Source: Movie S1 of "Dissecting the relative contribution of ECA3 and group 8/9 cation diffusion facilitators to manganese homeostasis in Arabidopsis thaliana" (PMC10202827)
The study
The authors compare manganese transporters of Arabidopsis, using single and multiple mutants, overexpressing lines, yeast assays and fluorescent protein fusions, to learn what each contributes under low and high manganese and where in the cell each is found.

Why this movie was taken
It is part of the localisation work on one transporter, MTP8. Green is MTP8 fused to GFP, driven by the 35S promoter; no second marker is shown. The caption says stable expression in Arabidopsis, imaged after 5 days of growth on half-strength MS medium; the main text cites the movie when describing transient expression in tobacco leaf epidermal cells, so the plant is not certain. Single-panel confocal time-lapse, 24 frames, stated interval 1.4 s (about 32 s in all if every frame is kept). No clock or scale bar is visible in the first and last frames. In the last frame only about the top 40% contains image; the rest is blank.

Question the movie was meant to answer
Where in the cell is the MTP8::GFP signal, and does its arrangement change over time?

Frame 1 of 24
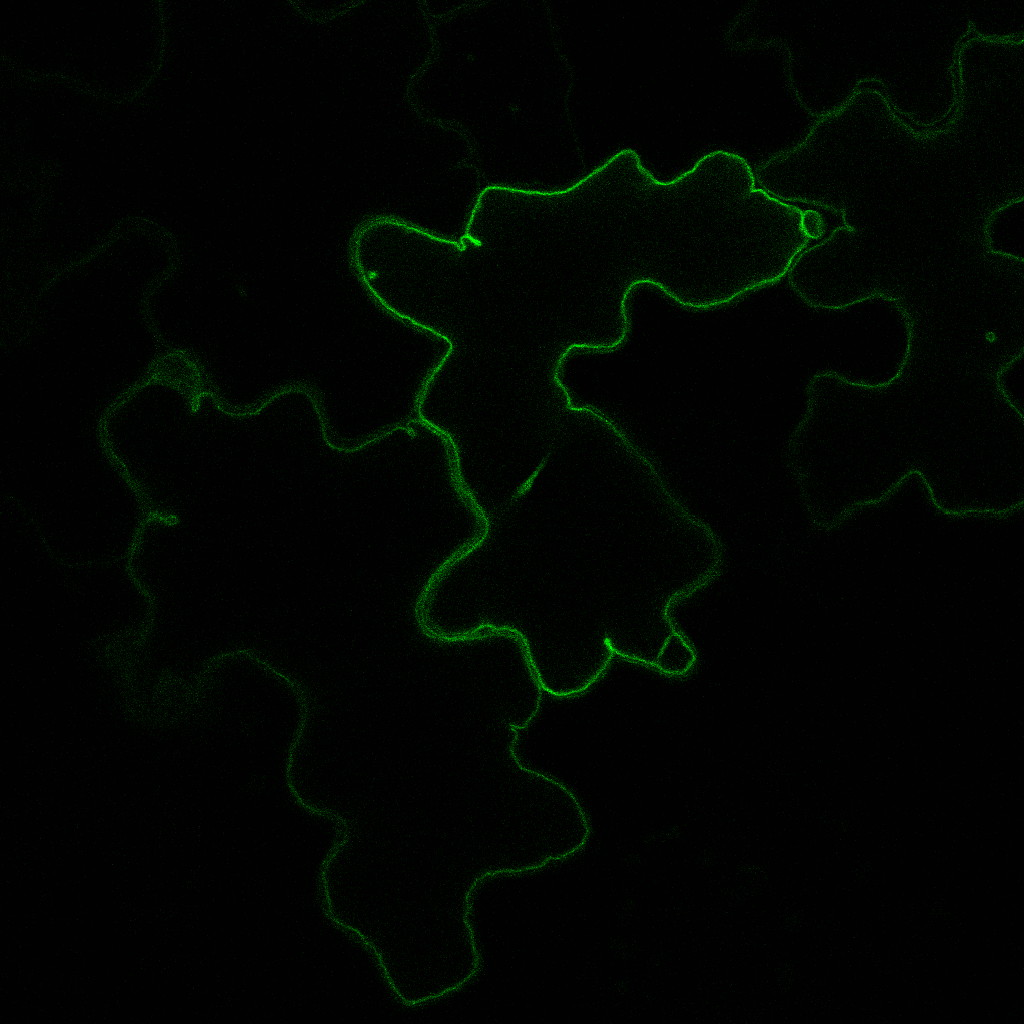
These lobed epidermal pavement cells are each filled by a large central vacuole, which presses a thin film of cytoplasm against the wall. MTP8 belongs to the cation diffusion facilitators; from other work, it is a vacuolar-membrane (tonoplast) transporter (PMC5591227) that moves manganese out of the cytosol into the vacuole, probably in exchange for protons, so that excess metal is stored safely. The movie asks where MTP8::GFP sits when driven by the strong 35S promoter, and whether that membrane moves.

At the start, MTP8::GFP lines the cell periphery as a thin, continuous layer and leaves the vacuole interior dark. At this scale the tonoplast and plasma membrane lie too close together for the outline alone to separate them. Membrane away from the outline is more telling. In the brightest cell, short folds project into the vacuole, a partition cuts off a triangular loop in one lower lobe, and a ring sits at the right lobe tip, on the wall side of the bright lining. A spindle-shaped streak across its middle is probably a transvacuolar strand cut by the optical section. Together these favour tonoplast, though without a second marker they do not prove it, and small rings could be vesicles or vacuolar bulbs.

Expression differs strongly between neighbouring cells, as expected for transient transformation, although uneven expression in a stable line could look similar. Movement cannot yet be judged.

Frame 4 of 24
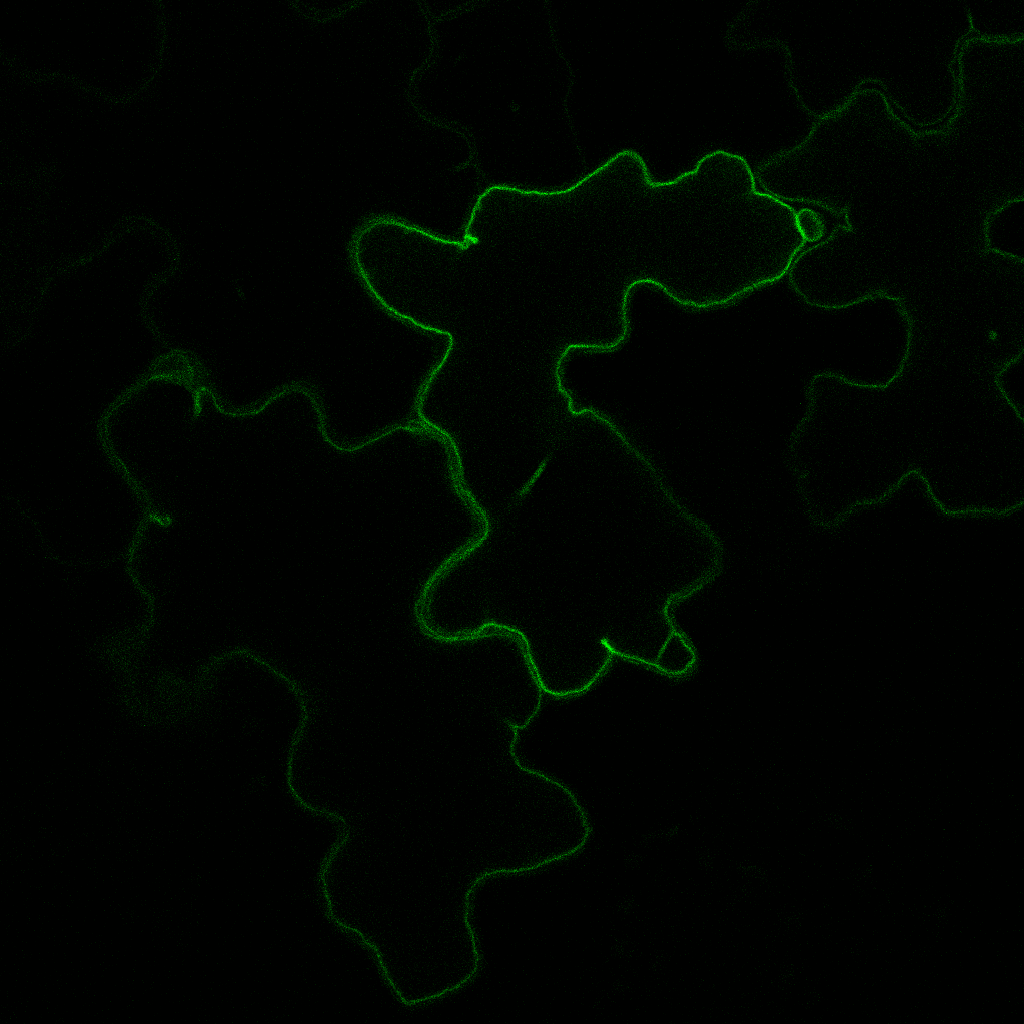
The tonoplast, if that is the membrane MTP8::GFP marks, is being reshaped within about 4 s while the cells keep their outlines. In the brightest cell, the swelling on the central streak thins until only a slender line remains. That fits a bulge of cytoplasm passing along a transvacuolar strand, although the strand could also be shifting through the optical section. The small spot in its left lobe disappears, and the short folds change length and angle. Small kinks also form along the cell edge, and beside it, in the neighbour, a hook flattens into a broader patch.

Probably actin–myosin streaming pulls and pushes the thin cytoplasm, and the slack membrane follows. The wall-bound outline holds still, so drift of the whole leaf is unlikely.

The ring at the right lobe tip and the triangular loop in the lower lobe persist, so not every inward structure is short-lived. This mobility strengthens the tonoplast reading, but no marker confirms it.

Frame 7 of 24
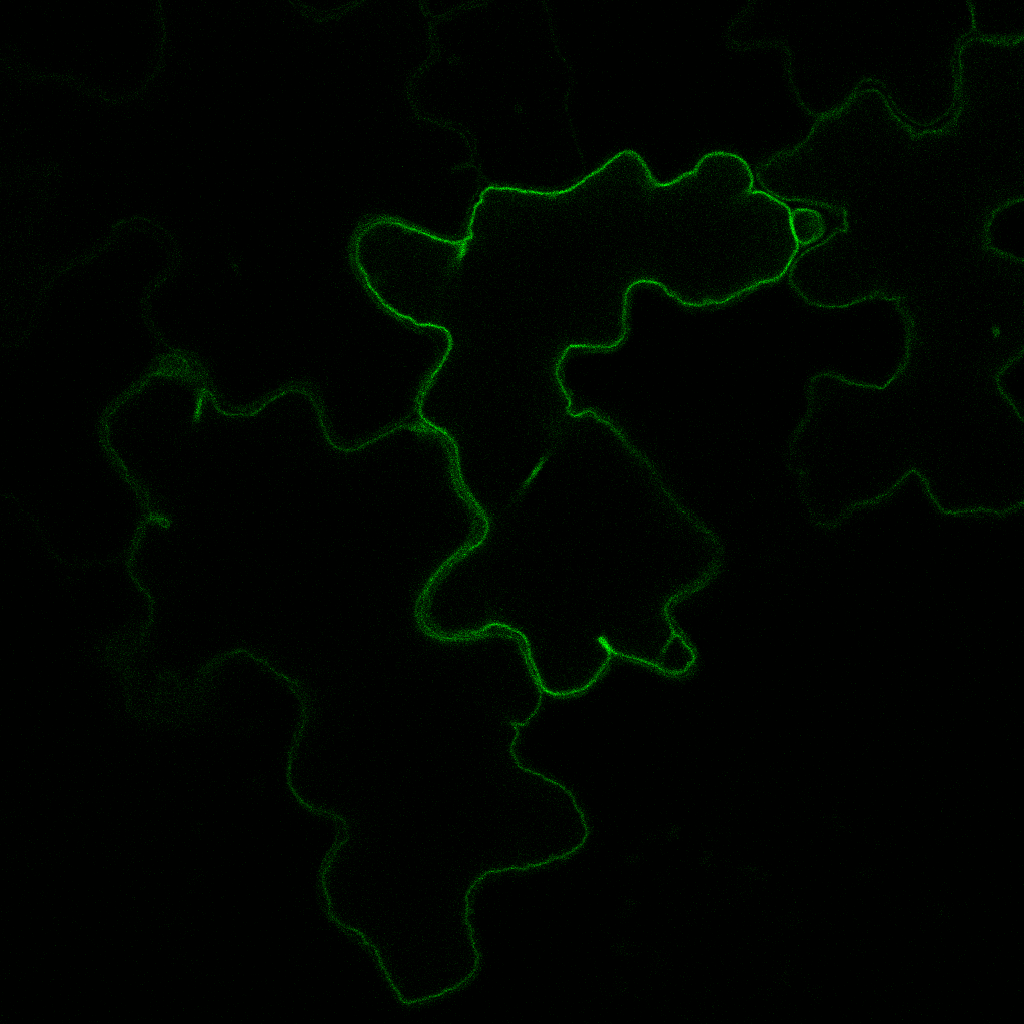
The membrane carrying MTP8::GFP keeps remodelling locally, over about 4 s, while each cell's overall outline stays put. At the upper-left corner of the brightest cell, a compact knob becomes a tapering fold pointing into the vacuole. At the waist, the small waves settle into a smoother edge, although the hook there persists. Probably streaming cytoplasm is shifting slack tonoplast, but a fold swinging through the optical section would look similar.

The ring at the right lobe tip widens from a tilted oval into a rounder profile, and the adjoining lining flattens against it. A membrane bending around the inside of a separate compartment favours tonoplast over plasma membrane. The ring could be a small vacuole or a section through a tonoplast fold that closes off the lobe tip; no marker distinguishes them.

The central strand barely changes, so streaming there is either slower now or invisible to a membrane label.

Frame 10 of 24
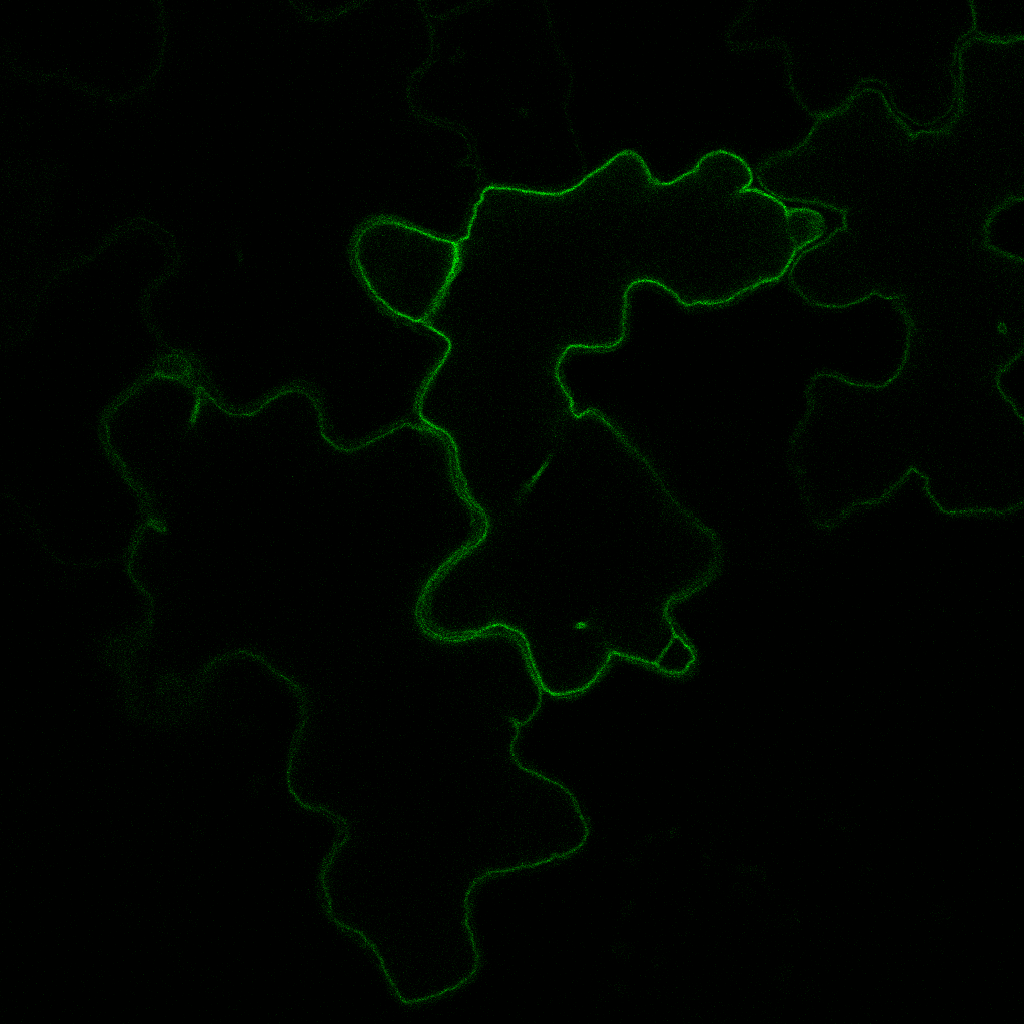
The vacuole of the brightest cell now appears subdivided in this plane, because MTP8::GFP membrane spans the neck of its upper-left lobe. The fold pointing into the vacuole was the visible end of this partition: a faint band first reached the opposite edge, then brightened into a continuous line within about 3 s. Its upper part carries about twice the signal of the lining, as expected where tonoplast bounds a thin sheet of cytoplasm on both sides. Probably actin–myosin pulls this sheet along, though it may have formed earlier and slid into the section. Plasma membrane hardly explains so mobile a bridge. In tobacco cells, similar sheets looked like walls between vacuoles in single sections but had gaps (PMC1190192), so the lobe need not be sealed off.

At the right lobe tip, the septum between the ring and the main vacuole weakens and, by the last step, is interrupted along most of its length; haze spreads inside the ring. The septum may be tilting out of the section or opening.

In the lower lobe, the bright stub stays attached until the last step, when only a separate spot remains inside the vacuole. That could be a strand cut crosswise or a detached vesicle.

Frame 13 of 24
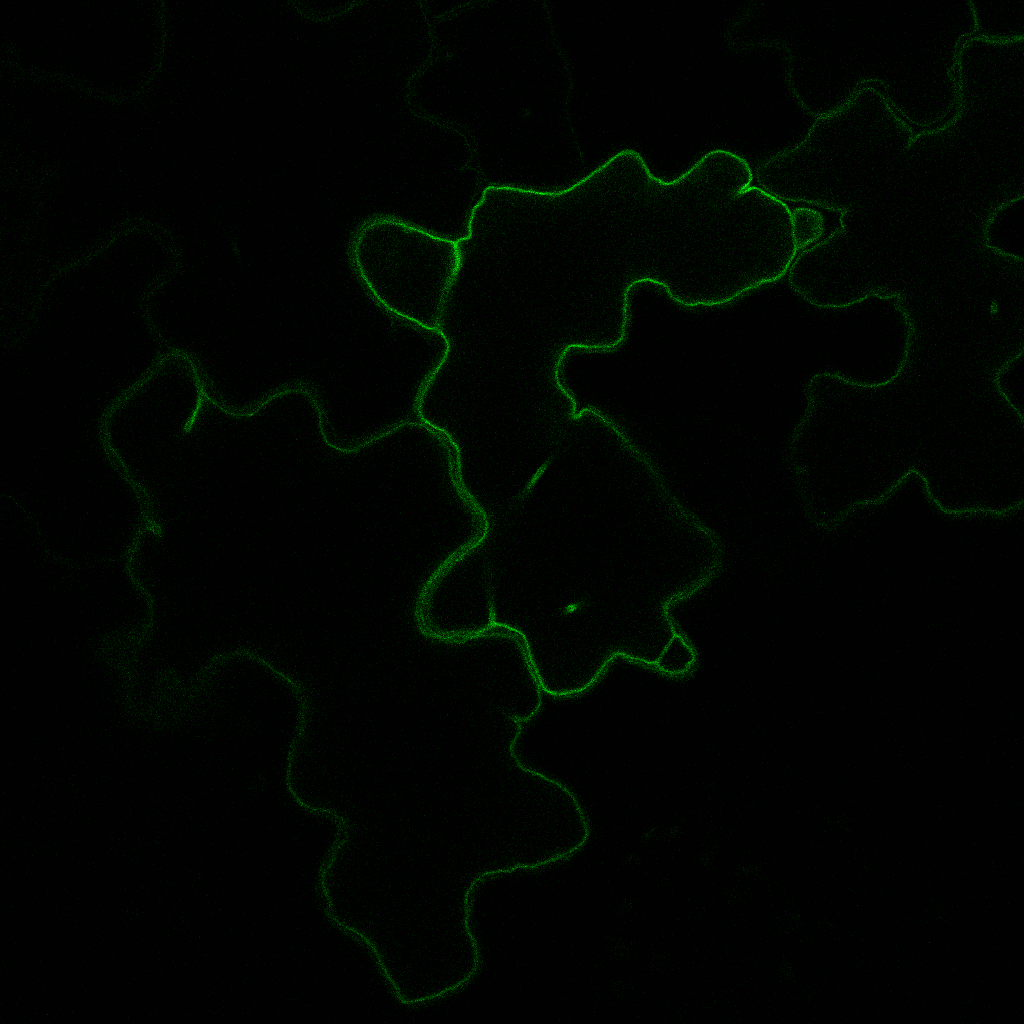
A second strand or sheet of cytoplasm now crosses the vacuole of the brightest cell, at the neck of its lower-left lobe. MTP8::GFP membrane there first forms a small peak on the cell edge, then a faint line rises from it toward the opposite wall and strengthens over the last two steps. As with the first partition, it may be extending or sliding into the optical section. The first partition persists, but its lower attachment slides along the edge toward the cell body and its lower half dims. Probably actin–myosin forces drag both; actin is not labelled here.

At the right lobe tip, the interrupted septum becomes continuous again within about 3 s. Its ends show first as stubs, then the line rejoins between them. Such reversal argues that a tonoplast fold moved through the section, rather than two vacuoles fusing. Beside it, a short fold on the upper edge grows into the vacuole.

The separate spot survives every step; a transvacuolar strand cut crosswise and moving would fit, as would a vesicle. In the left-hand neighbour, the membrane closing off a hazy upper corner disappears between the first two steps, opening that corner to the main vacuole while the fold beside it remains.

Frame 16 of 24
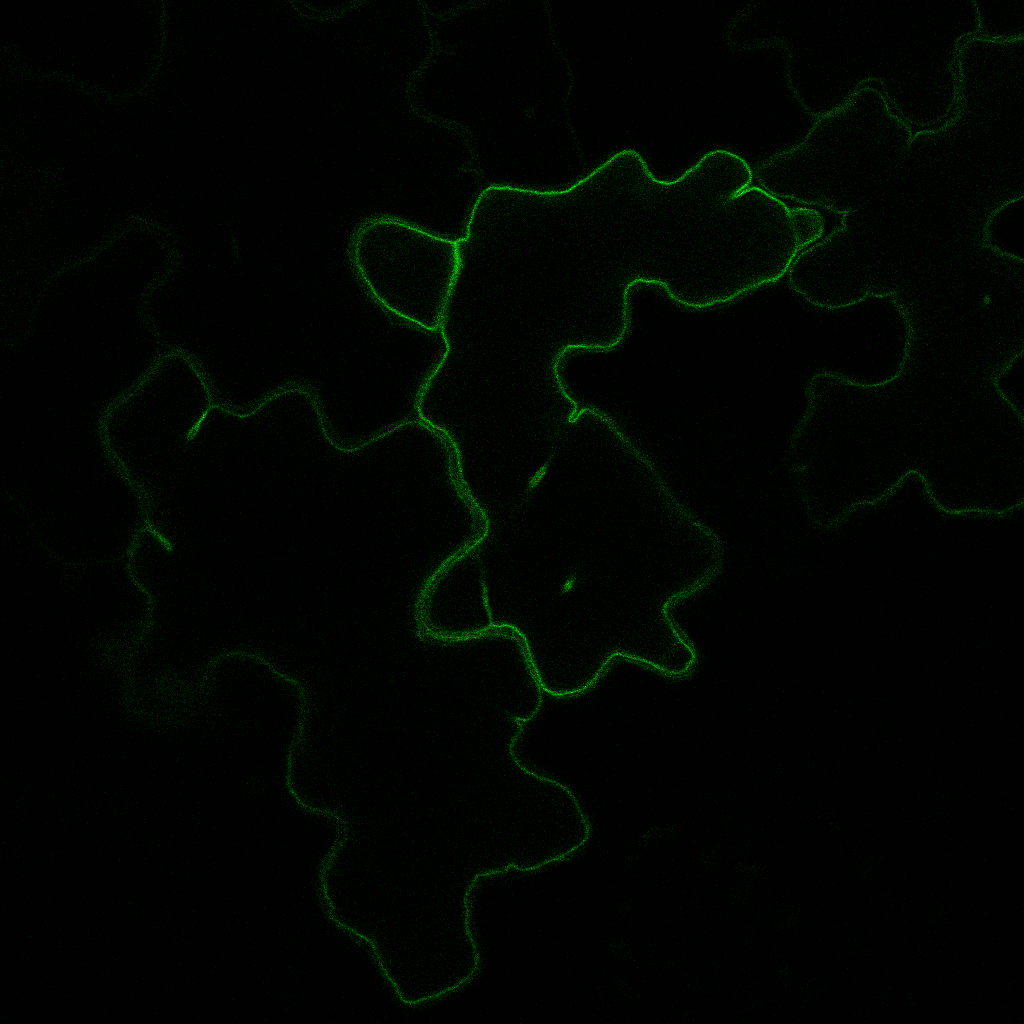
The tonoplast of the brightest cell, as I read the MTP8::GFP membrane, loses one partition from view while keeping two others. The partition closing the triangular loop in its lower right lobe persists for two more steps, its inner end leaning toward the tip while its foot stays put, and is gone by the last. A faint haze spreads through the lobe as the line goes, so the sheet probably tilted or slid out of the optical section; merging with the lining is less likely. The septum at the right lobe tip fades again in the same step, after two steps as a continuous line. The second strand is now clearer, its upper end swinging toward its lobe.

The separate spot opens into a tiny ring for two steps, then narrows again while drifting inward. A dark core inside labelled membrane fits a transvacuolar strand cut crosswise, tonoplast around unlabelled cytoplasm, but equally a small vesicle.

The central strand regains a thick swelling, so it is not inactive; a passing organelle or bulge of cytoplasm is plausible. In the left-hand neighbour, a blurred stub on the far edge lengthens into a rod pointing into the vacuole, so remodelling is not confined to the strongest expressor.

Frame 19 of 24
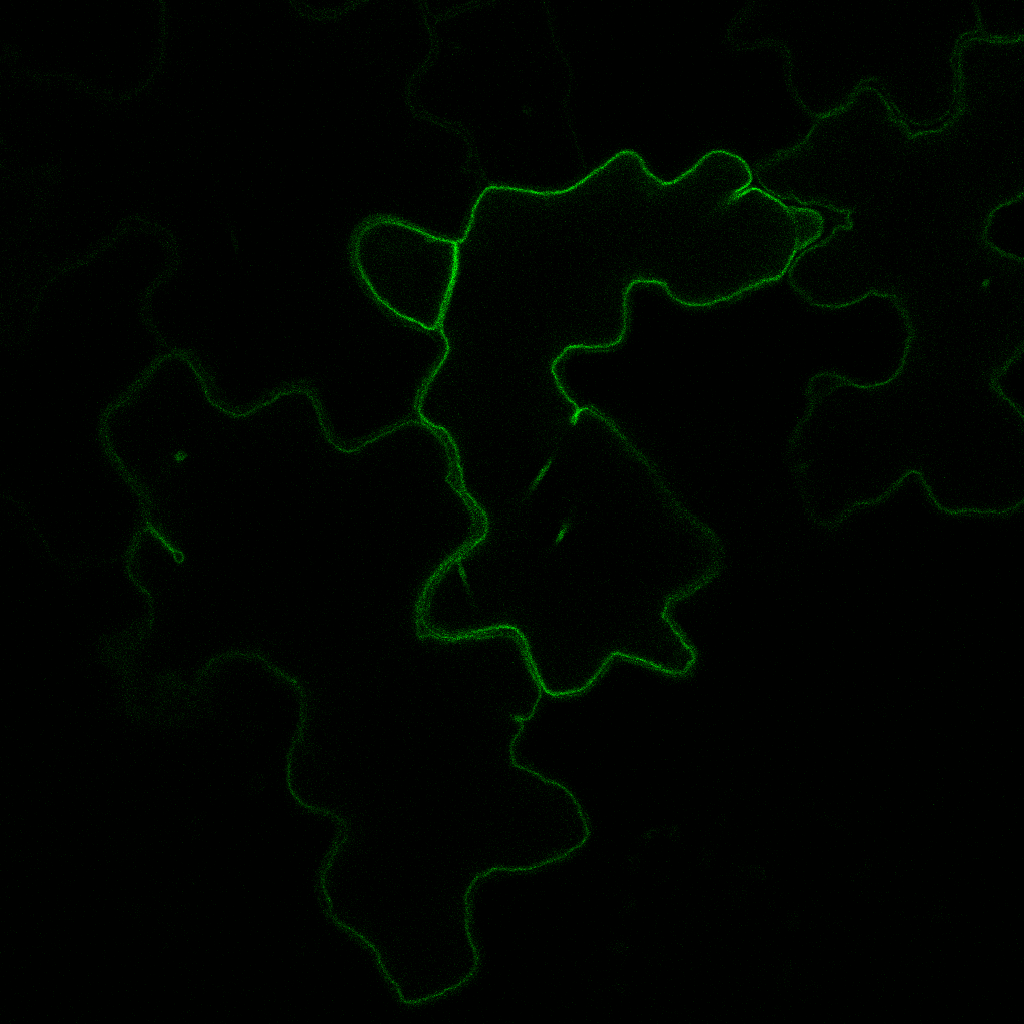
The strands and folds of membrane carrying MTP8::GFP keep moving through the vacuoles, and two lose visible connections. In the left-hand neighbour, the fold in the upper lobe separates from the lining within about 1.4 s, leaving a short rod that shrinks to a spot. The stub in the brightest cell did the same earlier. Probably the linking membrane slipped out of the optical section, leaving a strand cut crosswise, although fission cannot be excluded. The rod on that neighbour's far edge lengthens further and ends in a tiny ring, which fits tonoplast around a cytoplasmic bulge or organelle, or a small bulb or vesicle.

In the brightest cell, the second partition loses its lower attachment, while its upper end slides along the edge into the lobe as a short stub. The isolated spot moves toward the central strand and stretches parallel to it, favouring an obliquely cut strand over a round vesicle. The central swelling thins again, whereas the first partition stays intact, so remodelling is local rather than a general collapse.

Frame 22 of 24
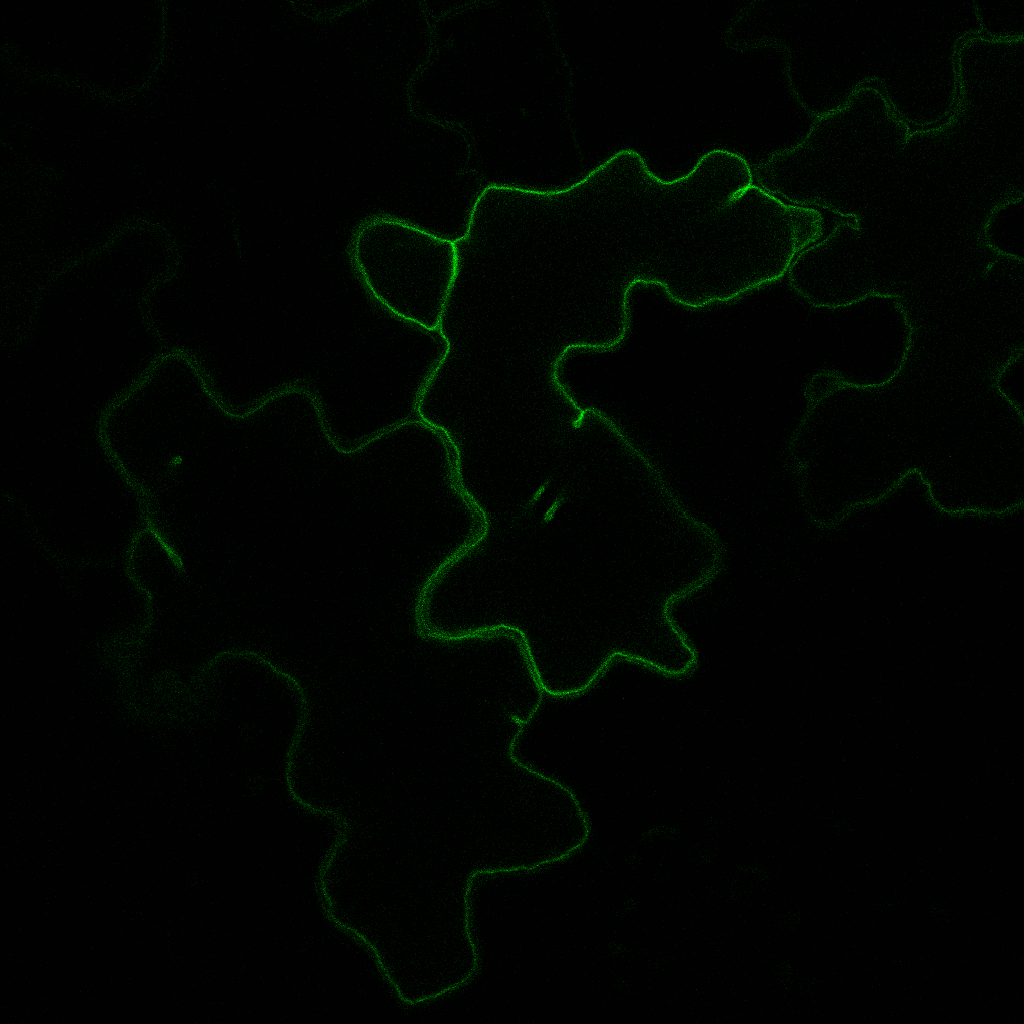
Two strands of cytoplasm, as I read them, come to lie side by side in the vacuole of the brightest cell. The isolated MTP8::GFP spot thickens for two steps, then stretches into a streak parallel to the shortened central strand as the gap between them narrows. Changing between a compact and an elongated profile fits a strand tilting through the optical section, or a bulge passing along it, better than a rigid round vesicle. From other work, actin filaments stabilise transvacuolar strands and myosin rearranges them (PMC1190192); no motor or filament is labelled here. The hook at the waist, by now a narrow stub pointing into the vacuole, swells at its tip around a small dark core.

The second partition's last stub vanishes within 1.4 s, by merging with the lining or leaving the section, while the first partition stays. At the right lobe tip, a faint, hazy septum shows again at the last step. In the left-hand neighbour, the rod loses its terminal ring and ends in a thickened taper, so the ring was no stable vesicle profile. In the right-hand neighbour, a small loop on the lining becomes clearer. Tonoplast remains the best reading, still without a marker.

